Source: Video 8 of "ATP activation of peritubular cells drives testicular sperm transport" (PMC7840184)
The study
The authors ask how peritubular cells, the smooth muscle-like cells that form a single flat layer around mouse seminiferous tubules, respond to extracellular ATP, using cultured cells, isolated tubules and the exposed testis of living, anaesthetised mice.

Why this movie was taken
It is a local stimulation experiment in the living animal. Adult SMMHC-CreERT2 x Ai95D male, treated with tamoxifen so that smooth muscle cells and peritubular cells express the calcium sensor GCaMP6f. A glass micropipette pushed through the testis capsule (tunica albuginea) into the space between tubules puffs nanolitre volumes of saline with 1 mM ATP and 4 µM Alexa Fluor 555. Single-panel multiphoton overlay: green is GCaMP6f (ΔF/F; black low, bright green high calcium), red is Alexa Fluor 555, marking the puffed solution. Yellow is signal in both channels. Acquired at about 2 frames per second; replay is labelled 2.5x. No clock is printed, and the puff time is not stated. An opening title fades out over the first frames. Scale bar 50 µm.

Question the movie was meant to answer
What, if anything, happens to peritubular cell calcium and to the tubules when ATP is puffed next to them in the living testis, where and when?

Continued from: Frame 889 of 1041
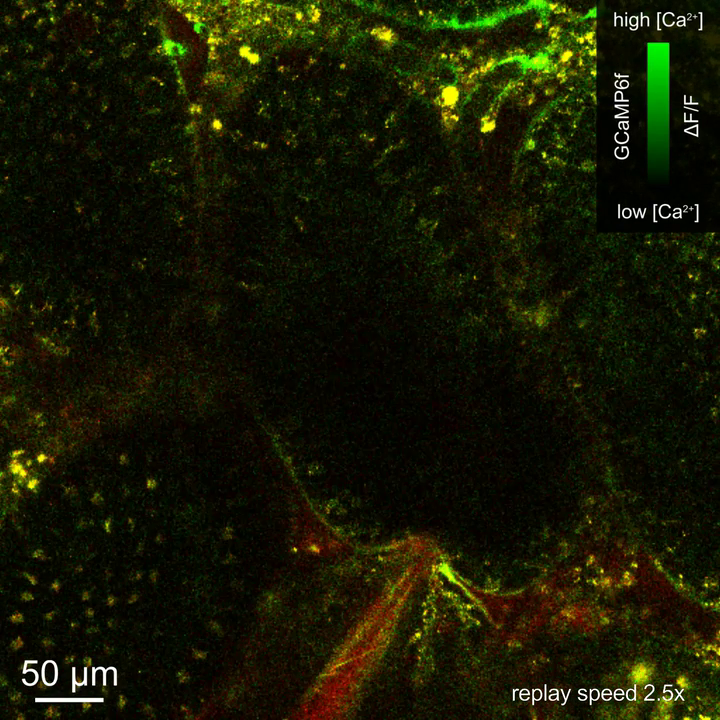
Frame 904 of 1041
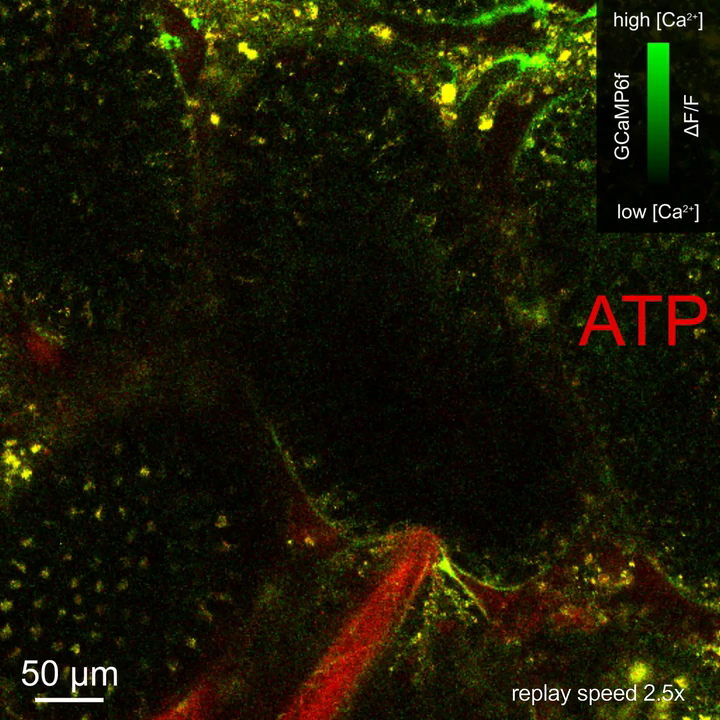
ATP solution has just been ejected, and it reaches the interstitium faster than the peritubular cells show a clear response. After the ATP label appears, the images change little at first; then Alexa Fluor 555 brightens and broadens at the tip, with new signal along tubule 3's flank beside the shaft and in the cleft between tubules 1 and 3, roughly 300 µm from the tip. Diffusion would need minutes to cover that distance, so pressure-driven flow through connected clefts, partly out of plane, probably carries it. This supports the drawn map as a forecast of spread.

The tissue near the pipette shifts by several micrometres with the dye, and no broad GCaMP6f rise precedes it, so this is probably a fluid push rather than contraction. Tubule 2's wall facing tubule 3 looks slightly sharper, which the shift could explain. The spontaneous signal beyond tubule 2's far end was already shrinking before the dye arrived, so its fall is recovery, not an ATP effect.

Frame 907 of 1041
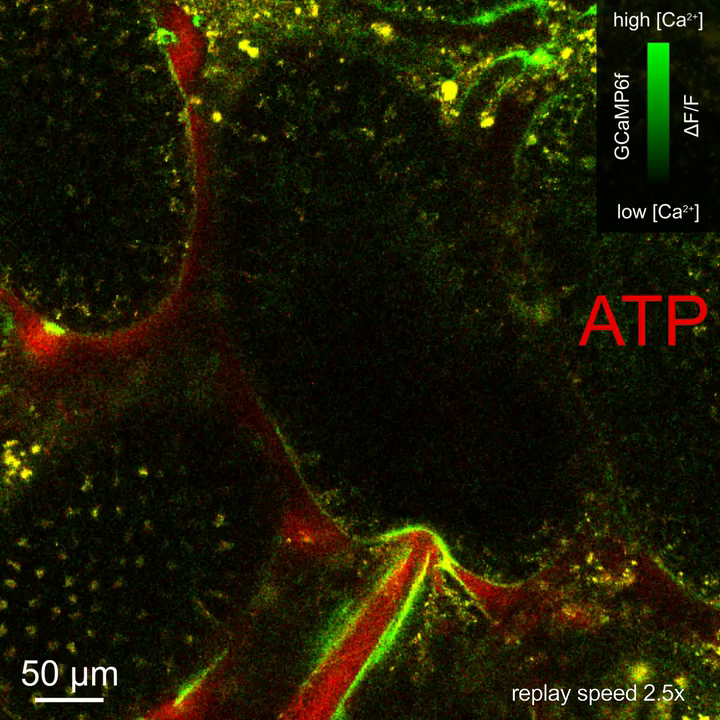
The peritubular cells begin to answer the ATP, and calcium rises first where the solution arrives. GCaMP6f jumps in tubule 2's wall over the tip, in strands along both sides of the shaft (probably muscle-like sheets pressed against the glass), and in a short stretch beside tubule 3's flank. A compact spot on tubule 1's wall also lights up where dye is densest, about 300 µm away. Calcium spreading from cell to cell would hardly reach that far within roughly one scan, so flow probably delivers ATP to each site separately.

Alexa Fluor 555 now sheathes tubule 1 and stays outside the tubules, largely as the map predicted. Much of tubule 1's dye-bathed wall is still dim, perhaps because signalling lags or ATP there is dilute. The cleft between tubules 2 and 4 shows neither dye nor a rise. Such speed fits P2X or fast P2Y signalling, but fluid pressure could contribute. No tubule has clearly contracted yet.

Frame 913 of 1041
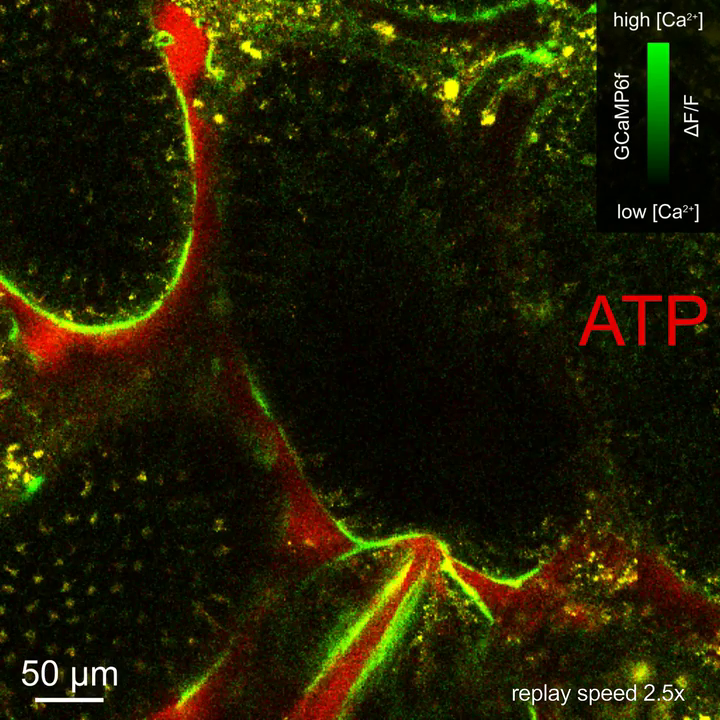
The peritubular layer now responds as a sheet: GCaMP6f jumps along nearly the whole dye-bathed wall of tubule 1 within about one scan (roughly half a second). This makes lag, or a dose still building up, the likelier reason that wall was dim in the last note. Both stretches of the arc light together with no visible front, which favours ATP reaching many cells almost at once over a slow cell-to-cell wave, although gap junctions could help.

On tubule 2, the rise spreads from the tip along both flanks, toward tubule 3 and the pocket beside tubule 4, with separate patches higher up the wall. Tubule 2's side of the cleft with tubule 1 stays mostly dim despite nearby dye, so exposure or sensitivity probably varies. The cleft between tubules 2 and 4 remains quiet.

Fresh Alexa Fluor 555 accompanies the rise, so fluid pressure is not excluded. The dent at the tip shifts slightly, but tubule 1 shows no clear contraction; calcium is leading any shortening.

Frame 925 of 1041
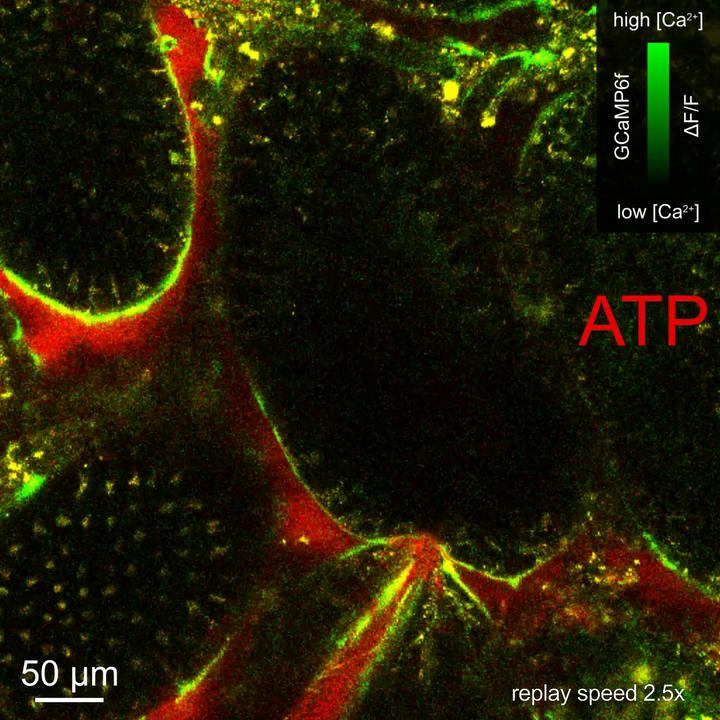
The tubule walls now begin to deform about a second after the calcium rise, the order expected if calcium is activating myosin. The lower arc of tubule 1, still strongly lit by GCaMP6f, moves inward by roughly 10 µm while its side facing tubule 2 and the pipette tip hardly move, so this is local bending rather than tissue drift. Dye fills the widening cleft outside it, so a fluid push could contribute. Tubule 2's wall on the tubule 4 side of the tip sharpens into a kink, and the speckles inside tubule 3 rearrange, probably as its contents shift through the optical plane.

Calcium is already fading at the tip and in the strands along the shaft, where the response began, while dye at the tip is still at its strongest. Receptor desensitisation or calcium reuptake is therefore likelier than loss of the solution, although refocusing by movement may add to it. Meanwhile tubule 4's wall beside the dye-filled pocket lights up, and within one scan the brightest stretch shifts roughly 40 µm along the wall toward the cleft with tubule 2 as the first stretch dims. Calcium may be passing from cell to cell, or solution may be reaching successive cells. The cleft between tubules 2 and 4 itself remains quiet.

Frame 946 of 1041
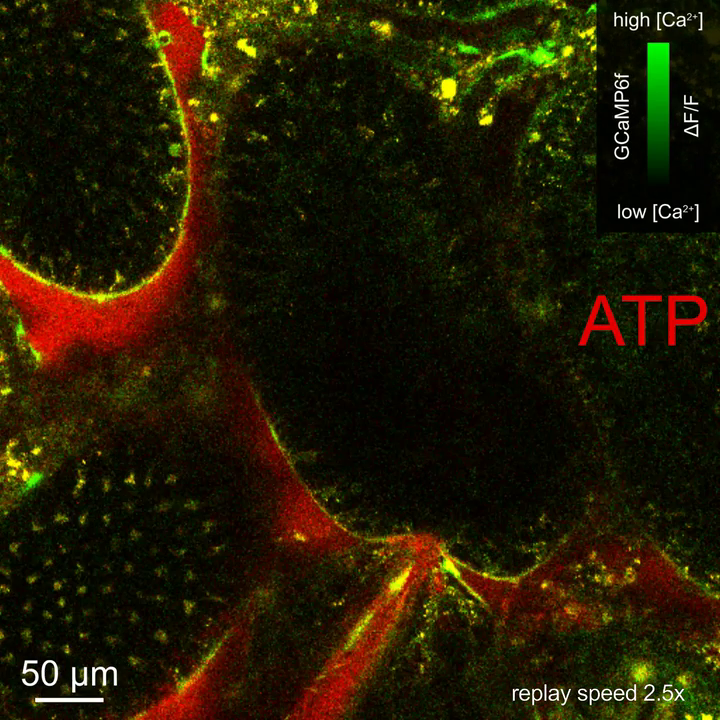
Tubule 1 keeps contracting as its calcium falls. Over about 2 s, its lower arc moves inward by roughly another 15 µm, mostly in the first second before slowing towards a plateau, while its side facing tubule 2 shifts only a few micrometres. GCaMP6f meanwhile fades from a thick, bright band to a thin rim. Contraction outlasting the calcium peak is expected of smooth muscle, where myosin light chains stay phosphorylated until a phosphatase acts.

Alexa Fluor 555 fills the widening space, but its opposite border barely retreats. This favours tubule 1's wall pulling inward over fluid pushing both sides apart, though pressure could still help.

Calcium also drops in the walls of tubules 2 and 4 while dye remains, so the signal probably ends through receptor desensitisation, calcium reuptake or ATP breakdown, not solution clearance. Tubule 2's kink has smoothed out, so that deformation was brief. Isolated patches near the tip and on tubule 2's flank stay bright or flicker.

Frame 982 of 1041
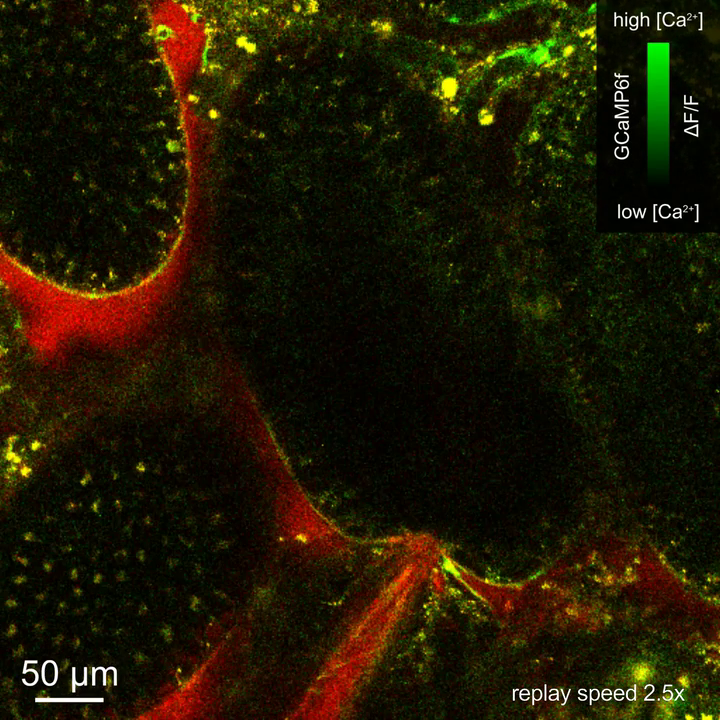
The peritubular cells are returning to low calcium, but tubule 1 stays contracted. Over about 3.5 s, GCaMP6f along its wall thins to a dim rim, and the signals along the shaft and beside tubule 3 fade. Tubule 1's lower arc moves in by another few micrometres, reaches its innermost position and then holds to within about 3 µm, while the cleft outside it stays wide and full of dye. Smooth muscle can hold shortening after calcium falls while myosin stays phosphorylated or its cross-bridges detach slowly; dense fluid in the cleft may also resist re-expansion.

The ATP label disappears partway through, when calcium had already dropped. Dye at the tip was dimming before that, so the label may not mark the exact end of ejection and cannot tell whether calcium fell with ATP still arriving. Receptor desensitisation, store emptying and ATP breakdown all remain possible; in other work a mouse peritubular P2X current desensitises only slowly (PMC9037061), so fast P2X desensitisation alone may not explain the fall.

Tubule 2's wall beside the tip eases outward by about 5 µm, and the speckles inside tubule 3 rearrange further, probably from slow settling of the tissue through the optical plane. The cleft between tubules 2 and 4 shows no sustained rise. Tubule 1 shows at most the first hint of relaxation.

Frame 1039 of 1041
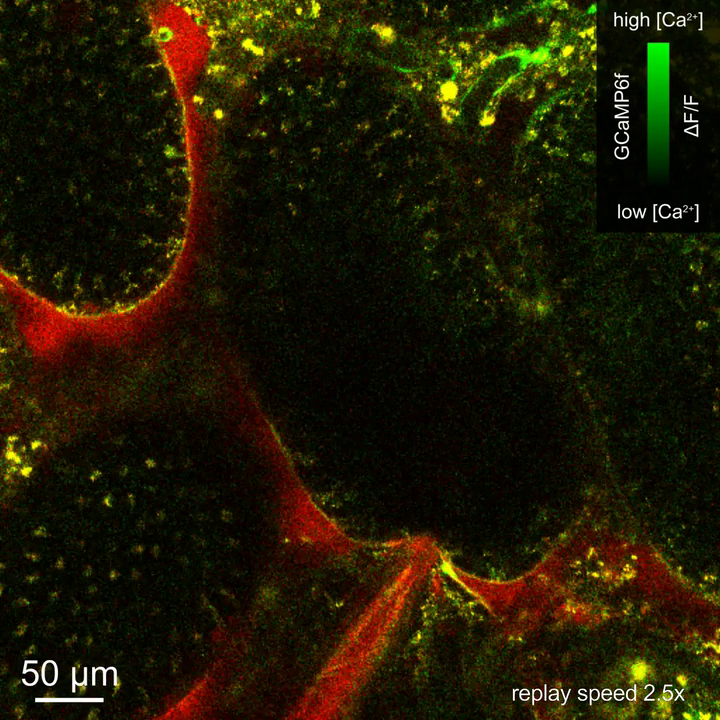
Tubule 1 is now relaxing. Over roughly 5.5 s its lower arc moves back outward by about 15 µm, fairly steadily and more slowly than it contracted, recovering more than half of the inward movement. Its side facing tubule 2 again shifts only a few micrometres. GCaMP6f had already thinned to a dim rim along this wall, so relaxation lags calcium by several seconds, probably because myosin light-chain phosphatase must act and cross-bridges detach before the stretched wall recoils. The wall beyond tubule 2's far end, which contracted before the puff, is also easing back toward tubule 2, so slow relaxation does not depend on the puffed solution.

Alexa Fluor 555 stays dense as the arc narrows the cleft, so fluid there did not prevent re-expansion, as the last note allowed. No second calcium rise appears on this wall despite remaining solution, which fits desensitised receptors or local ATP breakdown.

Short stretches along the dye-poor cleft between tubules 2 and 4 light up twice and fade, probably spontaneous firing. The puff was thus followed by a reversible contraction; whether it moved sperm or fluid inside the tubule is not shown.

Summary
Peritubular cells form a contractile, one-cell-thick sheet around each tubule, facing the interstitial fluid. Times count about 0.5 s per new scan, which is roughly 0.1 s per live movie frame.

The opening (to about frame 680) is probably a held image. In the roughly 20 s of live baseline, GCaMP6f is mostly low, but short stretches of the walls of tubules 2 and 4 flash for a scan or two. From about frame 855 a wall beyond tubule 2's far end, probably another tubule's, lights up and then draws in by roughly 15 to 18 µm, before any visible puff. At frame 904, ejected ATP solution spreads through interstitial clefts, probably by pressure-driven flow. By 907 (about 0.5 s later), calcium rises at the tip and on tubule 1 about 300 µm away. By 913 (about 1 s), nearly all of tubule 1's dye-bathed wall and tubule 2's flanks are active, and tubule 4 joins by about 920 (1.5 s).

By 925 (about 2 s) tubule 1's lower arc is bending inward, and by 946 (about 4 s) it has moved roughly 25 µm in total while calcium falls. It stays contracted at 982 (about 7.5 s) and has partly relaxed by 1039 (about 13 s), still roughly 10 µm short of its position at frame 913. Probably myosin activation outlasts the calcium signal.

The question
Puffed ATP solution is followed by a fast, transient calcium rise in peritubular cells and a slower, partly reversed contraction, clearest in tubule 1. Calcium rises where solution arrives (907, 913), movement follows (925, 946), and relaxation comes last (1039). The dye-poor cleft between tubules 2 and 4 shows no rise timed to the puff, which supports local delivery.

The movie answers what, where and when clearly for this one trial. It only partly shows that ATP is the cause: no saline puff or receptor blocker is shown, fluid pressure could contribute, and one wall contracted without a puff. The tight timing with dye at several separate sites makes coincidence unlikely, and other work finds that mouse peritubular cells respond to ATP through P2X2 and/or P2X4 channels and P2Y2 receptors (PMC9037061). Tubules 2 to 4 shorten little or ambiguously, and no transport of sperm or fluid is demonstrated.

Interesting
1. Tubule 1 contracts most although the pipette touches tubule 2. Contractility might vary with the stage of the spermatogenic cycle, or the glass might restrain tubule 2. The difference is fairly clear, its cause uncertain. Test by staging tubules after imaging and repeating puffs with the pipette moved.

2. Calcium falls while dye remains, and tubule 1 stays contracted for seconds afterward. The first suggests receptor desensitisation, store emptying or ATP breakdown, although a P2X current in mouse peritubular cells desensitises only slowly in other work (PMC9037061); the second, slow myosin dephosphorylation. I am confident of the order, not the mechanisms. Test with paired puffs, a poorly hydrolysable ATP analogue, and inhibitors of ectonucleotidases or Rho kinase.

3. Two kinds of activity occur without a visible puff: brief local flashes with no visible shortening, also seen late along the cleft between tubules 2 and 4, and one long-lasting, widespread rise followed by contraction beyond tubule 2's far end. Signal length and the number of cells recruited may decide whether a wall shortens. Fast transients without contraction are known from other intravital recordings (PMC13399359). They may reflect intrinsic pacemaking or endogenous ATP. I am moderately sure they are spontaneous, since leaked ATP is possible near the pipette. Test by recording without a pipette, then adding apyrase, purinergic antagonists or gap-junction blockers.

